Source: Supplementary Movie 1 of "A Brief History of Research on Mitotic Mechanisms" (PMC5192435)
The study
A review of research on chromosome segregation from the nineteenth century until around 1990. One section covers experiments by Nicklas and coworkers, who used the tips of fine microneedles to tug on chromosomes in living grasshopper spermatocytes and study their attachment to the meiotic spindle.

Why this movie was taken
It illustrates those micromanipulation experiments and was made from an original film recording by Nicklas. In them, a chromosome is detached from its spindle fibres by repeated tugging with a needle, and can be bent and repositioned so that both of its kinetochores point towards the same pole; the cell is then followed. Unmanipulated chromosomes in the same cell serve for comparison. The view is a single panel of transmitted light, probably phase contrast, in which chromosomes look dark; no fluorescent marker is described, and the pink and green tints are probably from the film or its transfer. The file has no descriptive caption. Grasshopper species, exact meiotic stage, frame interval and scale are not given, and no clock is visible in the two frames supplied.

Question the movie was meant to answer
How does a chromosome behave after it is detached from the spindle and repositioned with a needle?

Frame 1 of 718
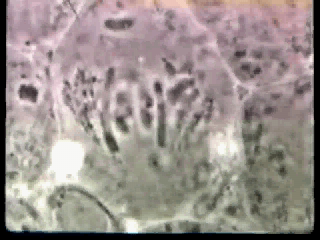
This is a grasshopper spermatocyte, probably in late prometaphase or metaphase of meiosis I, with neighbouring testis cells pressed against it. At this stage, homologous chromosomes are held together by chiasmata as bivalents. Each homologue's kinetochores attach to microtubule bundles, which pull it toward a spindle pole. When partners face opposite poles, the opposing pulls create tension; other work by Nicklas shows that this tension stabilizes attachment, while attachments lacking it tend to be lost and replaced. The experiment tests this by detaching a bivalent with a needle and pointing both kinetochores at one pole, then asking whether the cell corrects the error.

The spindle already appears bipolar, its axis running from the dark rod near one end of the cell toward the clear cytoplasm opposite. Several bivalents are drawn out along this axis across the middle, and some enclose pale gaps, as expected of homologues pulled apart but still linked. The microtubules themselves are not resolved. Granular threads flanking the chromosomes are probably mitochondria, excluded from the spindle. The isolated rod near one pole is perhaps the unpaired X, which commonly lies there, though a previously displaced chromosome cannot be excluded. No needle is clearly identifiable, and no anaphase separation is evident.

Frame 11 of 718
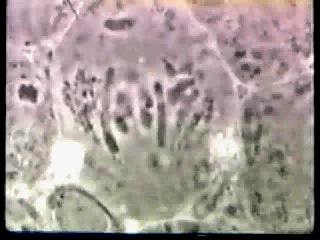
The spindle holds its arrangement over this short stretch. The bivalents keep their positions and stretched shapes, and the pale gaps within some of them neither widen nor close, so no homologues have begun to separate. This fits bivalents held by balanced, opposing pulls from their kinetochore fibres. It does not prove balance, though, because the frame interval is unknown and slow chromosome movement could be too small to see over ten frames.

The lone rod near the pole also stays put, neither joining the bivalents nor moving closer to the pole, which does not settle whether it is the X or a displaced chromosome. No chromosome is being tugged or bent and no needle can be identified, so these frames serve as a baseline against which any later displacement can be judged.

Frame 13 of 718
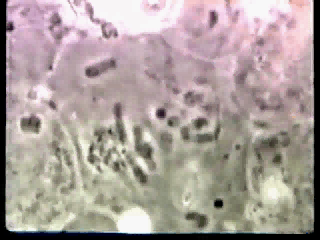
The experiment has already begun in this view: a dense, bent body with a chromosome's thickness lies well off the bivalent row, in the clear cytoplasm toward the opposite pole, and a pale haze with a sharp bright-and-dark point at its tip sits right beside it. This is most likely a microneedle, mostly out of focus, next to a chromosome it has pulled away from the spindle. The whole field rearranges in a single step, so this is a break in the film; the detachment itself was not recorded.

The dark block in the cell alongside and a lone rod near the pole reappear, so this is probably the same spermatocyte, though a different cell cannot be excluded. If it is the same, the long straight bivalent that stood beside the far-side group is no longer in the row, making it a candidate for the displaced one.

The remaining bivalents are still elongated roughly along the spindle axis, as expected if kinetochore fibres are pulling on them. The isolated rod is now tilted and still unidentified. Two compact, very dark spots, one near the row and one near the displaced chromosome, are probably dense granules.

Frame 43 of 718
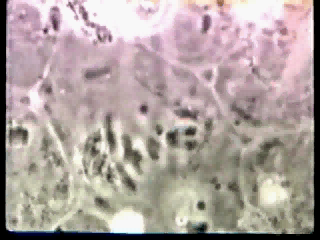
The needle stays over the displaced chromosome throughout this stretch, so the experimenter is probably still handling it. The pale haze and its bright point keep their place just above the dark body, which now lies partly outside the view near the cell margin; by the current frame the point appears to touch it. The chromosome shows no return toward the row, and none would be expected while a needle holds it.

The other bivalents remain lined up across the spindle, still drawn out along the pole-to-pole axis, although the picture passes through several focal depths with abrupt steps. Chromosomes and neighbouring cells fade and sharpen together, and the same row returns each time. This fits bivalents held by opposing kinetochore pulls, with no anaphase, so the needle disturbs essentially one chromosome.

The far-side group changes from an angular arrangement to compact lumps around a pale gap, perhaps a ring-shaped or tilted bivalent seen at another depth. The two dark spots behave like granules or droplets: they dim with focus and drag no chromosome. The lone rod near the pole remains apart.

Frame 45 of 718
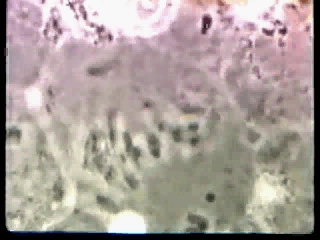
The needle has been lifted away, leaving the displaced chromosome alone in the cytoplasm toward the opposite pole. In one step the pale haze and its bright point vanish, and the upper part of a hooked chromosome remains where the needle had been, near the edge of the view. The step includes the neighbouring cells, so the focus also changed or film was skipped, and the withdrawal itself was not recorded.

The cytoplasm between the displaced chromosome and the row now looks smooth and almost free of granules, as expected where dense spindle microtubules exclude mitochondria; any new kinetochore fibres would have to grow through this region, but none is resolved.

The other bivalents keep their row and remain drawn out toward the poles, so opposing kinetochore pulls appear to hold them and nothing suggests anaphase. The far-side lumps keep their arrangement around the pale gap, which favours a real configuration, perhaps a ring-shaped or tilted bivalent. The lone rod stays apart. The dark spot near the displaced chromosome stays compact and separate although the needle has gone, which supports a granule.

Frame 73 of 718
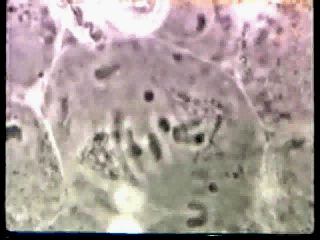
The displaced chromosome is left to itself and keeps its hooked shape, well off the bivalent row in the granule-poor cytoplasm toward the opposite pole. No needle haze returns, so the bend outlasts the contact at least for this interval. It is probably a bivalent moved there by the needle, though its original displacement was not recorded. More of it comes into view as it shifts slightly toward the row, but the nearby granule shifts a similar distance the same way, so this does not yet show that a kinetochore fibre is pulling it.

The other bivalents stay stretched pole to pole, so the spindle evidently still holds them, and the lone rod has not joined them. The far-side group keeps its pale centre across focal levels, supporting a ring-shaped or tilted bivalent. Beaded mitochondria remain at the spindle's flanks.

Both dark spots sharpen as round bodies, drift slowly and drag no chromosome, as granules or droplets would.

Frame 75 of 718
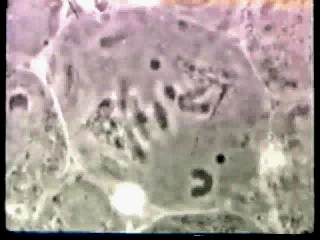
The displaced chromosome now resolves as a continuous horseshoe lying alone between the bivalent row and the cell's opposite margin, which has come into view and shows that the chromosome is inside this spermatocyte. The field jumps as a unit, and the horseshoe keeps its place relative to the lone rod and the bivalents, so the framing and focus changed and the chromosome has not measurably moved.

Its two ends face the same side, but that side lies roughly across the spindle axis. If this is a bivalent with kinetochores near those ends, they point together toward neither pole, so the same-pole placement that Nicklas made with the needle is not shown here. Kinetochores facing sideways could later be reached by microtubules from either pole. No kinetochore fibre is resolved, but the closed bend fits a chromosome free of the opposing pulls that still keep its neighbours stretched pole to pole. No needle touches it, so it is probably the manipulated bivalent left to itself for observation, with the undisturbed bivalents as its comparison.

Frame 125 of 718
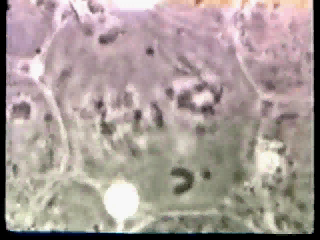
The displaced chromosome now moves independently, for the first time, before the needle interferes again. From a tight horseshoe it gradually opens into a shallow crescent and shifts a short way toward the bivalent row, while the nearby dark granule drifts the opposite way, so field drift alone does not explain it. One end swings toward the row, as expected if a kinetochore there were capturing microtubules and being pulled. Elastic relaxation after the needle's bend, or tilting in depth, could also open it, and no fibre is resolved.

At the end of this opening, pale streaks converge from the row onto the leading end, probably the needle coming down. By the current frame the movement has abruptly reversed: the chromosome is hooked again and lies back toward the cell margin, with a pale haze between it and the row. That is too sudden compared with the earlier slow opening to look like a steady spindle pull, so renewed needle contact, with film skipped, is the likeliest cause. The manipulation was therefore not finished.

The other bivalents hold their row until focus blurs them, with no sign of anaphase.

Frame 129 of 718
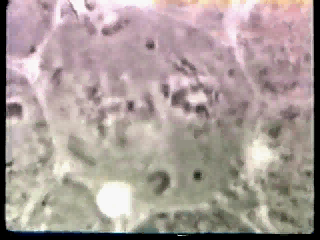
The displaced chromosome is probably being handled with the needle again, with no sign yet that the spindle has captured it. The horseshoe collapses to a compact dark body with a faint tail near the cell margin, as if tipped nearly end-on in depth, then reappears as a hook. Allowing for the shift of the whole field, it ends up farther from the nearby granule, having moved mostly sideways, along the bivalent row. A kinetochore fibre should pull it steadily toward a pole; this abrupt tumble and sidestep fit pushing better, although the focus also jumps and frames may be missing.

The pale haze moves too, lying right beside the chromosome as it collapses and then back toward the row, which strengthens the needle reading, though no sharp tip is seen. The chromosome keeps its dense, flexible form, so it has been moved without being visibly broken.

The other bivalents blur but hold their row, so the disturbance is largely confined to the displaced chromosome. A faint straight rod at the spindle's flank may be another chromosome or a mitochondrion out of focus.

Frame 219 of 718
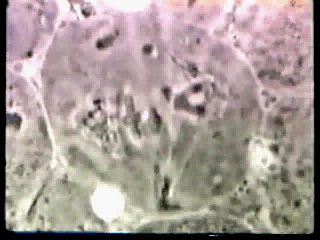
The spindle may be starting to recapture the displaced chromosome between two bouts of needle work. At first the needle is still down: within its haze a small light-and-dark tip touches the row-facing arm of the horseshoe. Once that clears, the horseshoe slowly opens into a hook and then an open curve, its row-facing end swinging toward the bivalents while the other stays near the cell margin. This repeats the earlier opening, and one end leading fits a kinetochore that has caught microtubules and is being pulled poleward. Elastic unbending is still possible, since no fibre is visible.

Then a pale streak reaches the chromosome from the side of the row and its leading end blurs and buckles. Straight light and dark edges come down on its middle, and the part nearer the margin is folded into a foot against the cell boundary, with the needle forming much of the upright of the resulting L. This abrupt reversal is best explained by a microneedle pressing the chromosome away from the spindle. Whether any new attachment was broken cannot be seen.

The other bivalents, including the ring-like one, keep their places with no anaphase, so the handling disturbs essentially one chromosome.

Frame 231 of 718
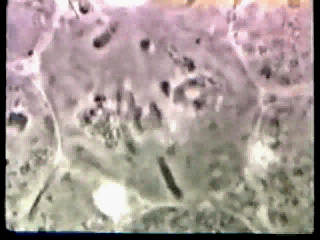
The displaced chromosome has been let go, at least for the moment, and has sprung open. The bent chromosome pressed against the cell margin becomes, in one step, an almost straight rod, and the sharp light and dark needle edges over it vanish. A pale patch and a small dark smudge remain between its upper end and the row, perhaps the needle raised but still nearby. The rod is about as long as the chromosome was along its curve just before it was pressed, so it has unbent without measurable stretching, which fits elastic recovery of a flexible chromosome better than a strong spindle pull. The abruptness, with a slight change of focus, suggests a skip in the film, so the release itself was not seen.

The rod lies roughly along the spindle axis, one end toward the bivalents and the other near the margin, and then holds still. Any pull from a new kinetochore fibre is therefore not yet visible. If its kinetochores lie near the ends, they no longer face one way, so the earlier horseshoe was probably a passing shape.

The other bivalents keep their row, with no anaphase.

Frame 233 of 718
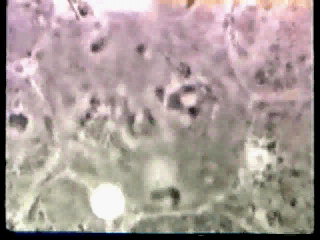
The displaced chromosome is probably being bent by the needle once more, so its straight state was only a brief interlude between contacts. In a single step the rod becomes a compact hook by the cell margin, one arm lying across the spindle axis and a shorter, denser arm turning toward the margin. A broad pale glow, like the earlier needle haze, now sits against its row-facing side, where the rod's upper end had been. The chromosome has moved away from the bivalents, opposite to a pull toward the row and too abruptly for kinetochore-fibre movement, though a skip in the film could hide the contact itself.

Its shorter appearance probably reflects bending and tilting in depth, not compaction. The other bivalents, including the ring-like one, shift and blur with the whole field but keep their row, so the spindle appears to hold them while one chromosome is handled. No reattachment is visible.

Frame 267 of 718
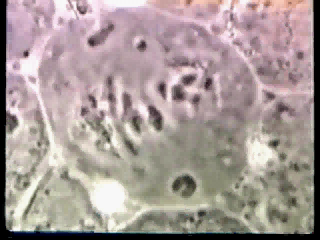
The needle has probably been withdrawn, leaving the displaced chromosome to the spindle. At first the pale glow still sits against the chromosome as it is bent into a hook; the glow then disappears as the whole cell comes into sharp focus, so release and refocusing cannot be separated. From there the hook slowly curls into a nearly closed horseshoe, and its opening turns from sideways toward the nearby cell margin.

If the kinetochores lie near its ends, both now face the nearer pole, which is the misplacement the experiment calls for. My earlier view that the horseshoe was only a passing shape was therefore too firm. The slow, smooth turn could reflect new microtubules pulling on the ends, but elastic recoil or tilting could also produce it. The chromosome makes no clear progress toward the row or the pole.

The other bivalents stay stretched between poles, without anaphase, so their attachments evidently survived. The lone rod slowly tilts near its pole, so it is mobile too, though untouched by any visible needle.

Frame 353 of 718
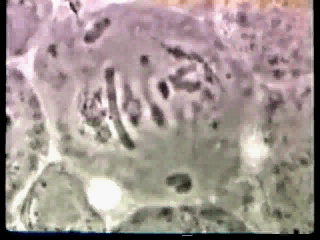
The displaced chromosome remains outside the bivalent row, with no clear travel toward the row or the nearby pole once field drift is allowed for. Its horseshoe slowly loosens and rolls: the notch that faced the near margin turns sideways, and one arm now reaches out across the spindle axis while the other stays curled. If the kinetochores lie near the ends, they no longer both clearly face that pole, so the placement I described was not held. A new microtubule pull on one end could do this, but so could recoil or tilting, and no fibre or needle is visible.

The spindle still holds the other bivalents. As focus deepens, two apparently separate pieces prove to be one long bivalent spanning the row, and its neighbour shows a pale central loop, as expected of homologues pulled apart but linked by chiasmata. The far-side lumps resolve into joined bars beside a mitochondrial thread.

The dark granule drifts steadily from the lone rod's side toward the row, so it is probably mobile cytoplasmic material. No anaphase is visible.

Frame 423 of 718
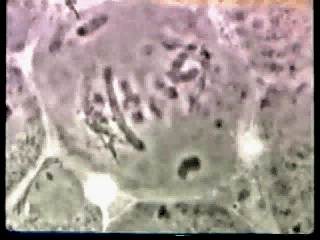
The displaced chromosome is now moving independently, slowly and steadily away from the near margin, toward the bivalent row and somewhat across the cell, even after field drift is allowed for. No needle is visible and the motion has no sudden steps, so a new microtubule attachment is probable, although cytoplasmic flow or release of strain could contribute.

It turns as it travels, from one arm reaching across the spindle to a compact arch whose notch faces obliquely toward the near margin. The arch leads and the tips trail, which is unexpected if kinetochores at both tips were being pulled toward the row. Perhaps only one arm is attached, or my guess about kinetochore position is wrong.

The long bivalent still spans the row, its near-pole end swinging slightly to the same side as the displaced chromosome. Its looped neighbour appears as separate lumps, probably through changing focus, so anaphase is not indicated. The drifting granule reaches a dark body in the row; the two briefly look like one, then resolve as separate spots.

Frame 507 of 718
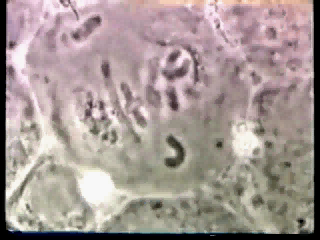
The spindle has probably recaptured the displaced chromosome and is now turning it. The chromosome keeps moving steadily toward the bivalent row and sideways toward the long bivalent, well beyond the small field drift. As it moves, its compact arch unfolds into an open crescent. One end now leads toward the row, and so toward the far pole, while the other stays curled on the near-margin side.

This revises my concern that the arch led and the tips trailed: a leading end fits a kinetochore there being pulled by new microtubules from the far pole. The other end may still be linked to the near pole or unattached; no fibres are resolved, and part of the unfolding could be tilt. The slow, needle-free progress makes elastic recoil alone less likely.

The long bivalent pales along its middle as focus changes but still spans the row. Its neighbour resolves again as two bodies joined by a pale loop, so its homologues remain linked and anaphase has not begun.

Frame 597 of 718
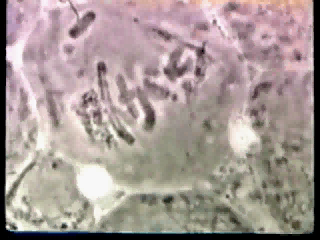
The displaced chromosome has probably been drawn back into the spindle and is becoming oriented like its neighbours. It advances steadily, end first, until it lies in the bivalent row beside the looped bivalent, far exceeding the slight field drift. The leading end keeps pointing toward the far pole while the curled trailing end gradually uncurls, leaving a gently curved rod nearly parallel to the spindle axis.

A kinetochore near the leading end being pulled by far-pole microtubules explains this well, and makes cytoplasmic flow less likely. The trailing end now faces the near pole. It may have gained microtubules there, giving bipolar attachment, or simply straightened under drag; no fibres are visible, and the chromosome shows no clear stretching that would indicate tension. Its leading end pales on entering the row, probably through focus or overlap.

The long bivalent shows fine parallel strands joining its dense ends, so its homologues still appear linked. The lone rod stays near its pole, without anaphase.

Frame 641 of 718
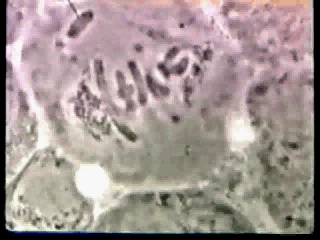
The displaced chromosome has probably gained attachments to both poles, so the spindle appears to have corrected the misplacement. It continues toward the far pole without a needle, at a nearly even pace and well beyond the small field drift. It straightens from a curved rod with a curled tail into a straight one beside the looped bivalent, with two dense ends and a paler middle. Once straight, its leading end gains somewhat on its trailing end, and the rod lengthens by roughly 15%. Straightening and slight lengthening would fit a second kinetochore fibre beginning to oppose the first. Drag on the trailing arm or flattening out of a tilt could do the same, because the trailing end still follows and has not been stopped; no fibres are resolved and steady tension is not proven.

Two dark granules move away from the row in opposite directions, each toward a pole. Nicklas described poleward transport of granules in such spindles; that may be happening here.

The long bivalent's middle fades as a mitochondrial tangle sharpens, but its ends keep their spacing. This is a focus change, not homologue separation, so anaphase has not begun.

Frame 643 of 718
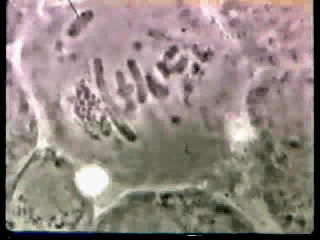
The spindle shows no clear movement over this short step, so the displaced chromosome appears to be staying where it was brought. It lies straight beside the looped bivalent, with dense ends and a paler middle, and shifts no more than its neighbours do. This is compatible with opposing kinetochore fibres now holding it, as I suggested, but two frames are too brief to show that it has stopped or is under tension.

The whole cell changes focus slightly: the mitochondria beside the long bivalent resolve into distinct beads, and the far-side group looks more clearly like dense lumps around a pale centre, again favouring a ring-shaped bivalent. The long bivalent's two dense ends keep their spacing, so its homologues have not separated. The granules on either side of the row move too little to test my suggestion of poleward transport. The lone rod stays near its pole, and anaphase has not begun.

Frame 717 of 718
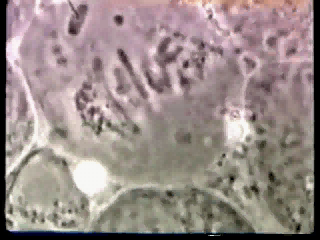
The recaptured chromosome is now being stretched along the spindle axis, the clearest evidence yet that the spindle holds it from both poles. Its leading end keeps creeping toward the lone rod's pole while the other end stays nearly in place and extends a pale, tapering tail toward the opposite pole. The body lengthens and thins gradually, coming to resemble its long neighbour. Opposing kinetochore fibres explain this well; flattening out of a tilt could add apparent length, and the fibres remain unresolved. My view that it was staying put was premature.

The two granules keep moving away from the row toward opposite poles, well beyond the field drift, strengthening the case for poleward transport.

The long bivalent's ends fade with focus but do not draw apart, so anaphase has not begun by the film's close. The cell thus appears to have reoriented a misplaced chromosome unaided; in Nicklas's other work, tension stabilizes such attachments.

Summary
In this spermatocyte, probably in meiosis I, kinetochore fibres appear to hold chiasma-linked bivalents in a row between two poles. No clock is shown, so times are frame numbers. Frames 1–11 show the row without a needle. After a film break, from frame 13, one bent chromosome, probably a bivalent, already lies off the row with an out-of-focus microneedle over it until frame 43; the needle is gone at 45. Left alone, the chromosome opened and shifted toward the row (75–121). The needle returned at about 123–141, the chromosome opened again with one end leading (143–187), and the needle pressed it to the cell margin (189–223). It was briefly straight (225–231), then bent once more (233–241). From 243 no needle is seen. The chromosome curled into a horseshoe open toward the nearby margin (267), rolled without clear travel until about 353, then moved toward the row, turning (353–507), leading with one end (507–597) and entering beside a looped bivalent by 597. It was straight by 641 and had lengthened by about a third by 717. Other bivalents stayed in the row, a lone rod stayed near the far pole, and anaphase was not seen.

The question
The movie answers partly. A displaced chromosome did not remain where the needle left it. Twice it began to open toward the row before the needle interrupted (75–121 and 143–187). After the last contact it travelled back without visible help, turned one end toward the far pole, joined the bivalents and became aligned and elongated (353–717, most clearly 423, 507, 597 and 717). Probably it gained new microtubule attachments, first to the far pole and then to both, correcting its misplacement. In other work, holding a wrongly oriented bivalent under tension with a needle kept it attached, supporting the idea that tension stabilizes attachments (PMC8003821). The initial detachment was not filmed, kinetochores and fibres were not resolved, and the same-pole starting orientation (frame 267) is inferred from shape. Elastic unbending could explain part of the two early openings. Bipolar attachment and tension are therefore interpretations, and timing, speed and the anaphase outcome remain unknown.

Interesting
The chromosome behaves like a flexible, elastic rod. Folded by the needle against the margin, it became nearly straight in one step (frames 223–225), with the length it had before being pressed (frame 183). I am moderately confident of elastic recovery, although a film skip hides the release. Calibrated needles and continuous fast imaging could measure stiffness and recovery.

Two dark granules moved from the row toward opposite poles as the displaced chromosome joined and stretched (frames 605–717). This could mean that the spindle transports non-chromosomal bodies poleward. However, a granule on the far-pole side had earlier drifted into the row (267–411), so transport is not always poleward. I am fairly confident of the movements, less so of the mechanism. Granule tracking with labelled tubulin, and inhibition of microtubule turnover or dynein, would test it.

The lone rod stayed near the far pole but changed its tilt without visible needle contact (frames 233–267 and later). It may be an unpaired X attached to a single pole. Confidence is low, since focus changes could mimic tilting. X-specific hybridization and kinetochore–microtubule staining in the same fixed cell would identify it.

